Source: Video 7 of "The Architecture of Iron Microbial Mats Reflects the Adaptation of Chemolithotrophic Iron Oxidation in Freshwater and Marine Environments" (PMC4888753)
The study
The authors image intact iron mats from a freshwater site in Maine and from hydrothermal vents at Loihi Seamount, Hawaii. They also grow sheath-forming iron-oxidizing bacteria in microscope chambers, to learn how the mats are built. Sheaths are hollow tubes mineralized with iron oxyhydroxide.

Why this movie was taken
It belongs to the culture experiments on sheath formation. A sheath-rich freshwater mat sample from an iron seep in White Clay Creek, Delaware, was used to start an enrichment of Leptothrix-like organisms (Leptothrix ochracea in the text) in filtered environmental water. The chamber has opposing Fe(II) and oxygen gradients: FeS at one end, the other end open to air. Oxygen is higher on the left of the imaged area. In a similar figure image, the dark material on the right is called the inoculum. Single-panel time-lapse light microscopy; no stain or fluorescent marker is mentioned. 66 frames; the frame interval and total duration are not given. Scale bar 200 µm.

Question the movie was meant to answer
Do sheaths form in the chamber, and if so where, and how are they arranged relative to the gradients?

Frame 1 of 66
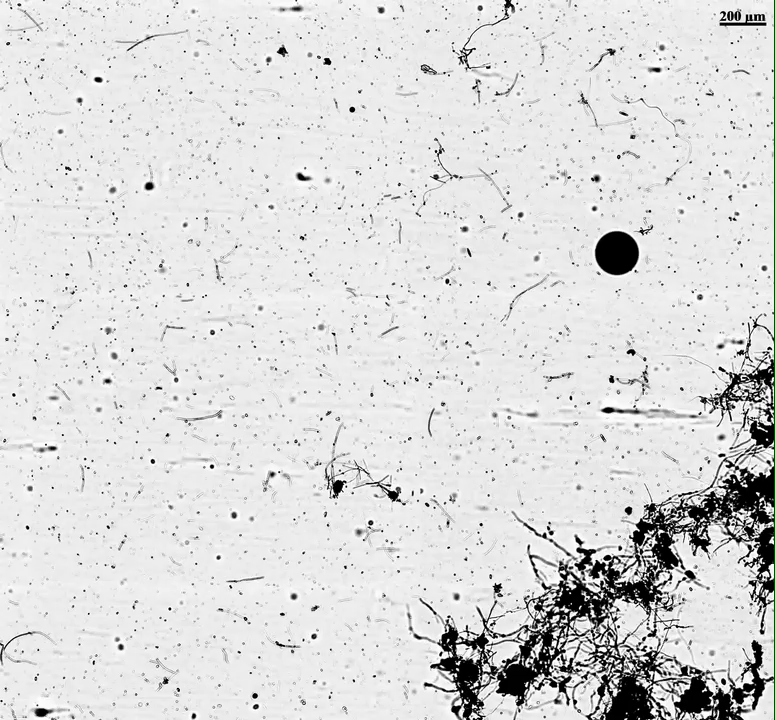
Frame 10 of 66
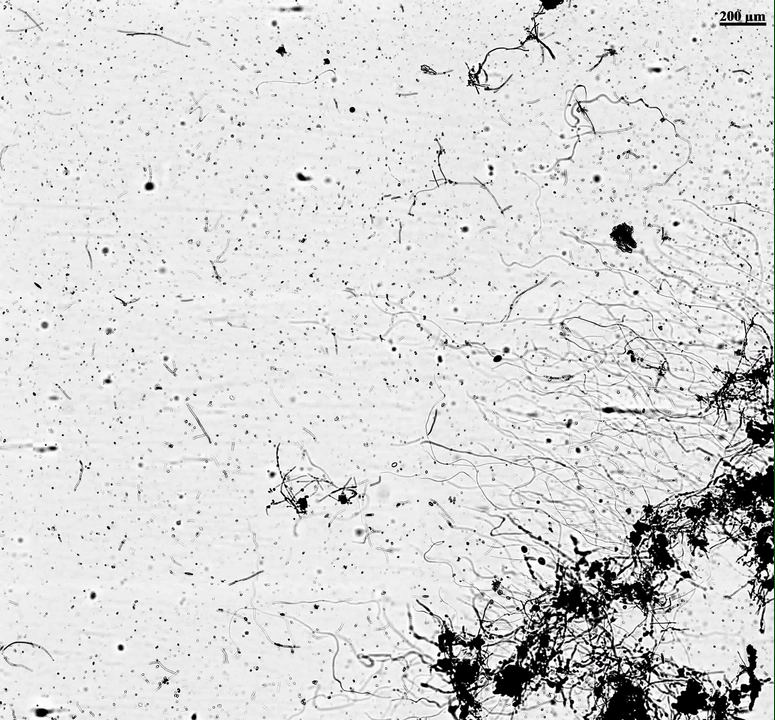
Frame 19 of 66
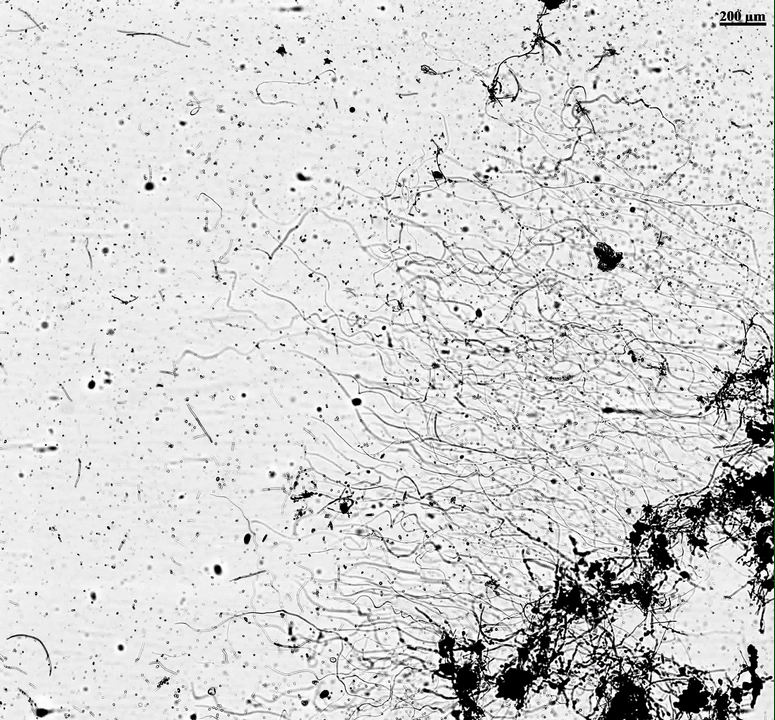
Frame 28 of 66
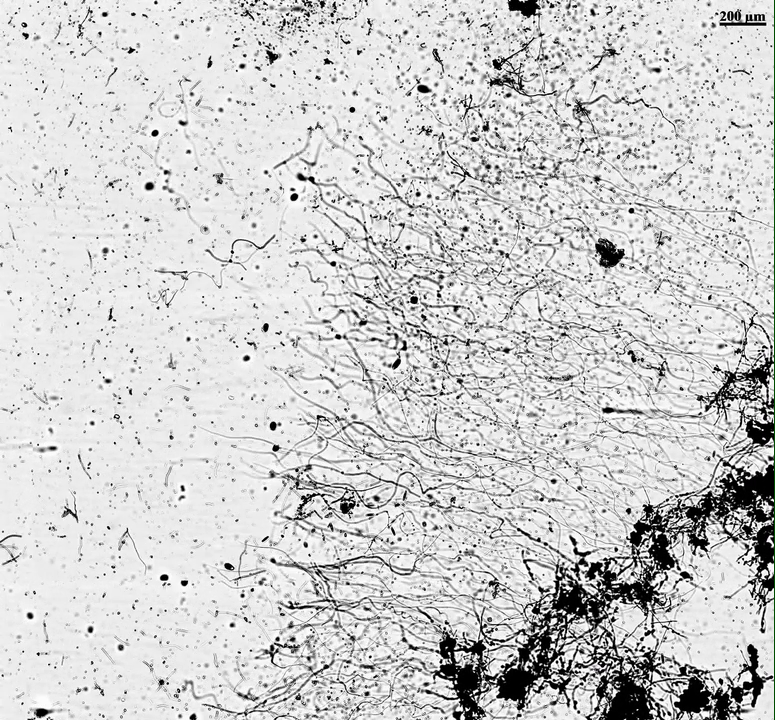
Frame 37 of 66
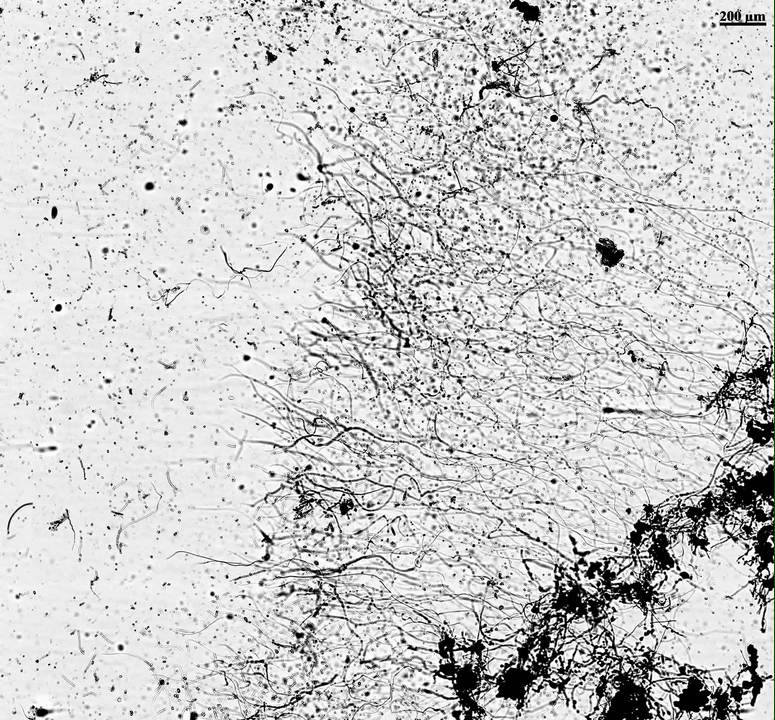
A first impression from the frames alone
Cell chains with very different starting points converge on one position in the gradient. Seen: the inoculum edge is oblique, so upper cells start much farther from the oxygen source. Threads from there run well over 1 mm, while threads from the lowest part extend only a few hundred µm in the early frames. By about frames 15-23 both reach a front that lies broadly across the gradient and does not copy the mat outline. Established: Fe(II) oxidizers need overlapping Fe(II) and oxygen. Inference: sheath length is set by position in a chemical field, not by a fixed growth programme or by time since leaving the mat. This supports taxis, or arrest at a preferred concentration, more strongly than parallel alignment alone. By the end the lower front is again farthest ahead, so the match to position is not perfect.

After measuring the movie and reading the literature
Bacterial threads line up despite uneven starts
In one film, iron-oxidizing bacteria leaving a ragged clump from starting points about a millimetre apart built thread arrays of very different lengths, so that their leading edge became a nearly straight line that then crept on toward the oxygen.

No oxygen or iron was measured in this chamber, and the result comes from one front in one film. The cause is therefore untested.

Leptothrix-like cells leave a mineral tube behind them as they move, so each thread records a journey. Here they start from a clump with a strongly oblique edge: its upper part lies about 0.9 mm farther from the oxygen side than its lower part. If all cells made tubes of similar length, the advancing front should keep much of that outline.

It does not. At frames 19-30 the front is nearly straight across 27 of 27 rows measured, with 58-150 µm scatter. Equal-length growth, parallel, fanned or spreading in all directions, misses the front by about 455-810 µm, even if more mat is assumed outside the frame. On an axis tilted by 14°, 16-18 of 18 strips lie within 100 µm of the common front at frame 26, against none of the starting points. The tilt fits early thread direction and Figure 9D, which appears to show this field turned by that amount, though the authors may have turned it only to make the front upright.

Three results count against the stronger reading. On the untilted axis the front still inherits 17-39% of the starting differences, and in those 16 strips alone simple fanning of equal-length threads could produce the same slope. Convergence as early as frame 15 is not secure, because the middle of the array lags. At frame 23 only 9-14 of 18 strips are within 100 µm.

The recessed part advanced faster: growth near the mat began within one or two frames everywhere, but the zone farther out filled at about frame 9 above and 15 below. The front did not stop. It slowed from about 88 to 15 µm per frame and crept on to the end. The lower lead in the last frame is mostly tilt, with wide uncertainty.

A shared, slowly moving iron/oxygen zone is the simplest account. The movie cannot tell whether cells steer to it, move only as fast as iron permits, or become visible when iron arrives; sparse lower threads wander early.

The paper already gives the main idea, a band at a likely optimal redox position and a unified front, and Figures 9B and 9D show it. New here are only the start-versus-front measurement and the continued advance. The three other culture movies show single sheaths and cannot test it. Bands at a preferred oxygen level are well known in swimming bacteria.

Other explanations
1. Fixed length or equal time since leaving the mat: predicts slope near 1 for parallel threads; observed 0.17-0.39 (image axis) or about 0 (14°) at frames 19-30. Under 5%.
2. Geometric smoothing by equal-length fanning. AGAINST MY READING: on the 16 image-axis strips alone it is NOT excluded. Simulated slopes of 0.27-0.45 at 1000-1500 µm (isotropic) and 0.27-0.64 (fans) overlap the observed 0.17-0.39. It fails over the wider 27 rows: best-fit error 455-501 µm (visible mat) against 85-98 µm for a straight line at frame 23, even with mat added outside the frame. Small clumps in the upper field were not modelled as sources. About 8%.
3. A moving Fe(II) front reveals or switches on threads without sensing: fits the common sweep and late filling of the lower zone. Against: sparse lower threads already grow, wandering, in frames 3-9, and early threads are directional. Not excluded, about 30% as main driver; it is a version of the shared-zone account.
4. Cell-to-cell coordination, proposed by the authors: not tested, about 5-10%.
5. Threshold, drift or debris artefact: drift negligible; slopes stay well below 1 at three thresholds, but low-threshold fronts are contaminated by debris, so weight rests on frames 19-30.

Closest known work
Nearest: PMC4888753 (source; opened, passages plus Figs 9 and 10): apparently the same slide and the same conclusion, a band at a preferred redox position and a unified front. Left as new: only the measured start-versus-front comparison and the slow continued advance. PMC6525433 (opened, passages): Azospirillum gathers in a stable band at a preferred oxygen level; same principle, but swimming cells, minutes, no mineral record. PMC5037351 (opened, passages): Leptothrix OUMS1 time-lapse of sheath extension and fragmentation around clumps; no opposing gradient or front in passages read. PMC11412304 (opened, passages): L. ochracea genomes; says sheath production may direct motility; no front imaging in passages read. Chan et al. 2011, Krepski et al. 2013 (stalks in microslides) and Vesenka et al. 2018 (sheath motility model) are cited in papers read but not found in searches and not opened.

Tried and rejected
First front metric jumped to floating debris late in the movie; replaced by the connected component of persistent lines, still unreliable at low thresholds after about frame 40. My first geometric null was run only on the tilted axis; rerun on the image axis it overlapped the data, so I widened the test to 27 rows and let mat extend outside the frame. 'The lower part merely started late' was tested: near-edge onset differs by 1-2 frames, though dense filling is later. The 15 µm agreement between thirds was a best case and is no longer the headline. One speed table stopped with an error after its first threshold and is not relied on. A check output was cut at its last lines. Threads cross too often for end-to-end tracing.

